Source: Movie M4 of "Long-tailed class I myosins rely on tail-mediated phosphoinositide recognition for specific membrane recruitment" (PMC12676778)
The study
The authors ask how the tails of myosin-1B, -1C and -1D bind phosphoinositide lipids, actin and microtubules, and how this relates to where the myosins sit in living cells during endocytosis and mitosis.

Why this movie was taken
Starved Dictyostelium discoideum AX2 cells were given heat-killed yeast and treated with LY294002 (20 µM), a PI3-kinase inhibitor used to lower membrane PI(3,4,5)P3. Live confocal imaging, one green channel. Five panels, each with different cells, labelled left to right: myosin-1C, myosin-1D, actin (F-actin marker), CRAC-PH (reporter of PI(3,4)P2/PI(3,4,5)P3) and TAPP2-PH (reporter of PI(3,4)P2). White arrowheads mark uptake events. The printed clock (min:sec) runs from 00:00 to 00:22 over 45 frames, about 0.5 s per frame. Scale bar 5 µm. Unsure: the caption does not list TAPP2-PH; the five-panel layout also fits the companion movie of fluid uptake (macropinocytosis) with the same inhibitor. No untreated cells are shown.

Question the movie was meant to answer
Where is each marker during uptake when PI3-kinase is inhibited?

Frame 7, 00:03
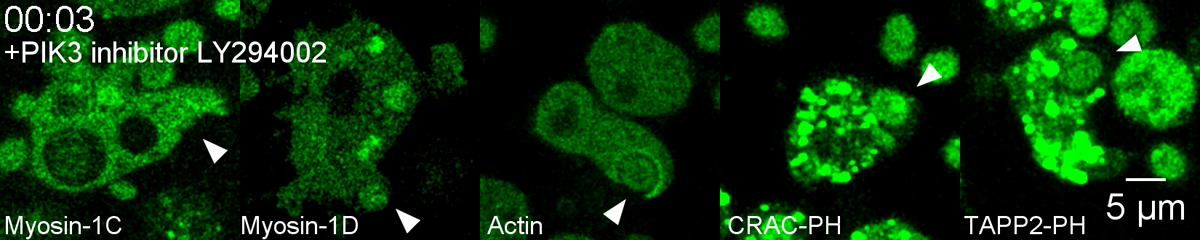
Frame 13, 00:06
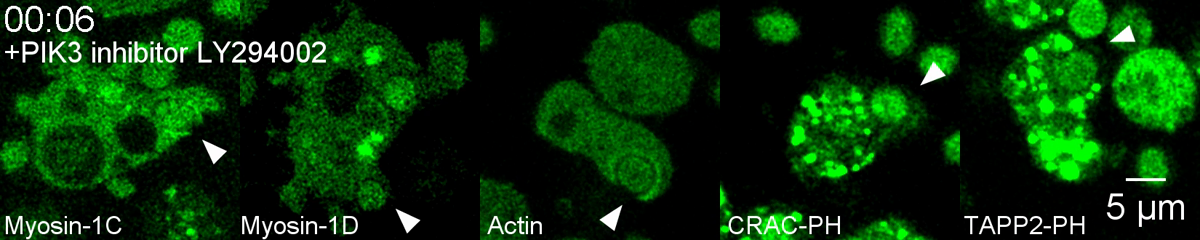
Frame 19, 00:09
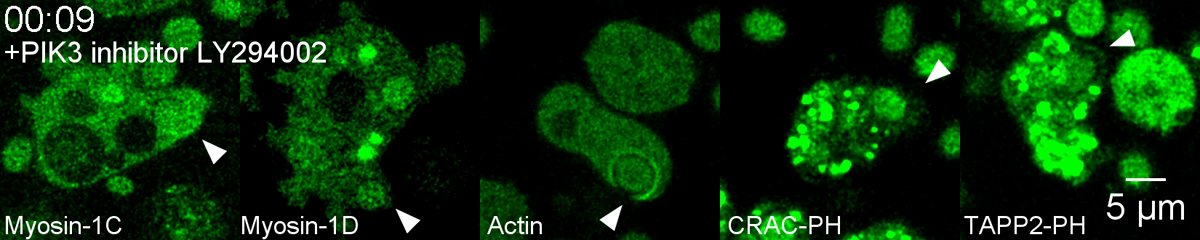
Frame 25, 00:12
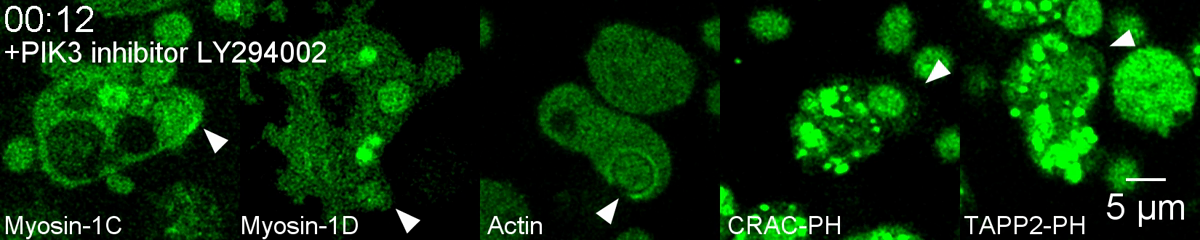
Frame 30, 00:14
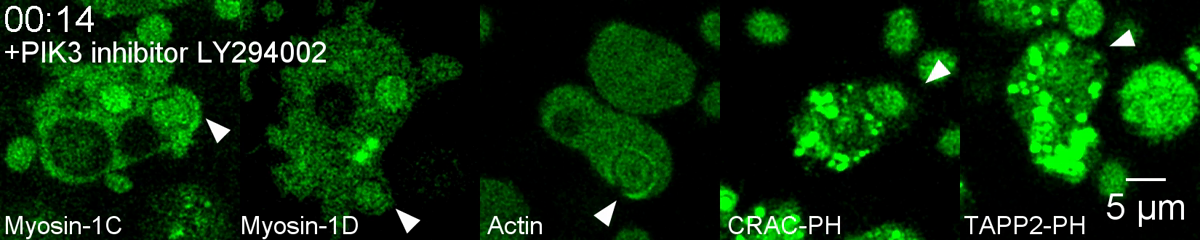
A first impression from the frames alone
One F-actin lip closes the cup at a nearly steady rate under LY294002. Frames and earlier measurements: the uncovered part of the yeast stays at about 85 degrees until 00:03. It then falls to about 70 (00:06), just under 60 (00:09), 45 (00:12), 30 (00:14), just over 20 (00:17) and zero by 00:20. That averages about 5 degrees per second with no clear stall. One dense lip does most of the travelling while the opposite wall stays put, so closure looks one-sided rather than like a ring tightening evenly. Established: PI3-kinase products normally mark cups, and this drug is used to lower them. Inference: once a cup is past its halfway point, a self-sustaining F-actin lip may need little PI(3,4,5)P3 to finish. The lipids may matter more for starting cups or for committing to large particles. One optical section can make a symmetric cup look one-sided, and inhibition is not shown in this cell.

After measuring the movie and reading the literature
An amoeba's feeding cup closes despite a drug
In one optical slice of one drug-treated amoeba, the last quarter of the cup around a yeast closes in about 20 seconds, mostly from one side, and at least one of three untreated cups in the same paper closes in the same lopsided way.

What cannot be tested comes first. This cell carries no PIP3 reporter, the drug is not added partway, there is one slice, and there is one treated actin cup. Whether late cups need PIP3 is therefore untested, and partial inhibition would look the same.

What is seen: in 1 of 1 treated actin cup, the uncovered arc of the yeast shrinks from 88 degrees at frame 1 to 10 at frame 40 and is no longer visible at frame 41. A line of about 4.2 degrees per second fits well and survives changes of threshold, radius and centre. The first reader's numbers hold. The wording needs correcting. The lip was already moving during the opening plateau, the opposite edge supplies about a fifth to a quarter of the closing, and the leading lip pauses for about 2.5 s near the end. A vanished gap in one slice does not prove sealing.

The same measurement on three untreated cups in movie M2 gives a mixed answer. The myosin-1C cup is clearly lopsided, with leading share 0.79 to 0.98 against 0.71 to 0.79 in the treated cup. So the drug is not needed for lopsided closing. The CRAC-PH cup closes from both sides, and the actin cup changes with threshold. Lopsidedness is therefore clear in 1 of 3, not a rule I can show here, although the authors describe cups as typically asymmetric.

Speed is also mixed. Untreated myosin-1C closes at about 8 to 10 degrees per second, and actin at about 10 at its steadiest threshold. Untreated CRAC-PH ranges from 4 to 10, overlapping the treated cup, and per micrometre the two are nearly equal. With one treated cup, different markers and hand-set centres, a slowing by the drug is only a faint lead. Two other treated cells in M4 gave no measurable lip.

The source paper already reports the main point: uptake and actin dynamics persist under the drug. Its Fig. 6h appears to show this event, beginning with a less closed cup. It does not plot lip angle. Macrophages under this drug still close on small beads but stall on large ones, and actin growth at the lip is known to close Dictyostelium fluid cups.

I read this as ordinary yeast uptake that tolerates the inhibitor. What is new is the time course of one cup. A useful test would compare volume movies of treated and untreated cells carrying both actin and PIP3 reporters, with the drug added before contact or at half engulfment.

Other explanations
These overlap with the main reading and with each other.
(a) Late cups need little PIP3 because the lip sustains itself (first reader): about 10%. For: the cup finishes. Against or missing: no PIP3 reporter in this cell; no early-versus-late comparison. Fig. 6h also shows an earlier, less closed cup under the drug, so the data do not favour a late-only role.
(b) Incomplete inhibition: about 40%. For: no readout in this cell; M4 PH-marker cells are full of bright vesicles. Against: the paper reports loss of cup marking under the drug.
(c) The drug slows closing: about 10%. For: 4.0-4.4 deg/s treated against untreated myosin-1C 7.7-10.3 in 14 of 15 settings (one outlier 4.6, where the trace ran past closure) and actin 9.4-10.5 at the steadiest threshold (6.4-15.8 overall). Against: untreated CRAC-PH 4.0-9.8 deg/s overlaps, and in length is about 0.24 um/s against 0.22 treated; 1 treated cup, 3 untreated, different markers and hand-set control centres.
(d) Oblique slice, rotation or focus change makes closing look one-sided: about 35%. For: left edge backs off early; section changes late. Against: lip tip really crosses the image (648,189 to 616,187 px).

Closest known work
Nearest: PMC12676778 (source, opened): same drug, same event in Fig. 6h, states that actin and uptake persist and cups are asymmetric. Left as new: only the lip-angle time course of one cup.
PMC4634337 (opened): macrophages with LY294002 close around 1.6 um beads with normal actin dynamics but stall as shallow cups on 8.3 um beads. Differs: Fc-receptor macrophages; the M4 phagosome, about 4.6-5.9 um across, lies between those sizes.
PMC3022777 (opened): Dictyostelium actin and PHcrac on budded yeast; progress is reversible and strong actin does not follow local PIP3. Differs: no PI3K inhibitor in the passages read.
PMC7416115 (opened): Ax2 yeast uptake takes 147 +/- 18 s from contact; 22% fail as the PIP3 patch fades. Differs: mutants, no drug on yeast in the passages read.
PMC7614961 (opened): macropinocytic cups close at the lip by continued actin polymerization; PI3K-null cells make no macropinosomes. Differs: no particle.
PMC4374526 (opened): axenic NF1 mutants take yeast; Ras and PI3K mark phagosomes. Differs: no lip kinetics.
PMC2991294 (opened): zipper model with a bottleneck near half engulfment. Differs: model and Fc-receptor cells.
PMC6304743 (opened): review; no inhibitor test of yeast cups in the passages read.

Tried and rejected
First M4 tracker jumped off the yeast; replaced. Automatic M2 tracking mis-centred; replaced by hand-set interpolated centres, then varied by +/-2 px and three thresholds. Several actin and CRAC-PH settings failed or jumped (leading share above 1, or too few frames), so their rates are coarse; the actin panel label lies close to the measured ring. M4 myosin-1C and -1D panels were viewed as further treated cups: the myosin-1C fold appears to wrap a yeast by about frame 30 but the weak rim gives no reliable lip angle; the myosin-1D yeast stays at the edge with no clear closing lip. Neither adds a count. M3 has no comparable yeast cup. My first report's 'one-sided closure is normal' and 'the untreated actin cell has two lips' were too strong and are withdrawn.

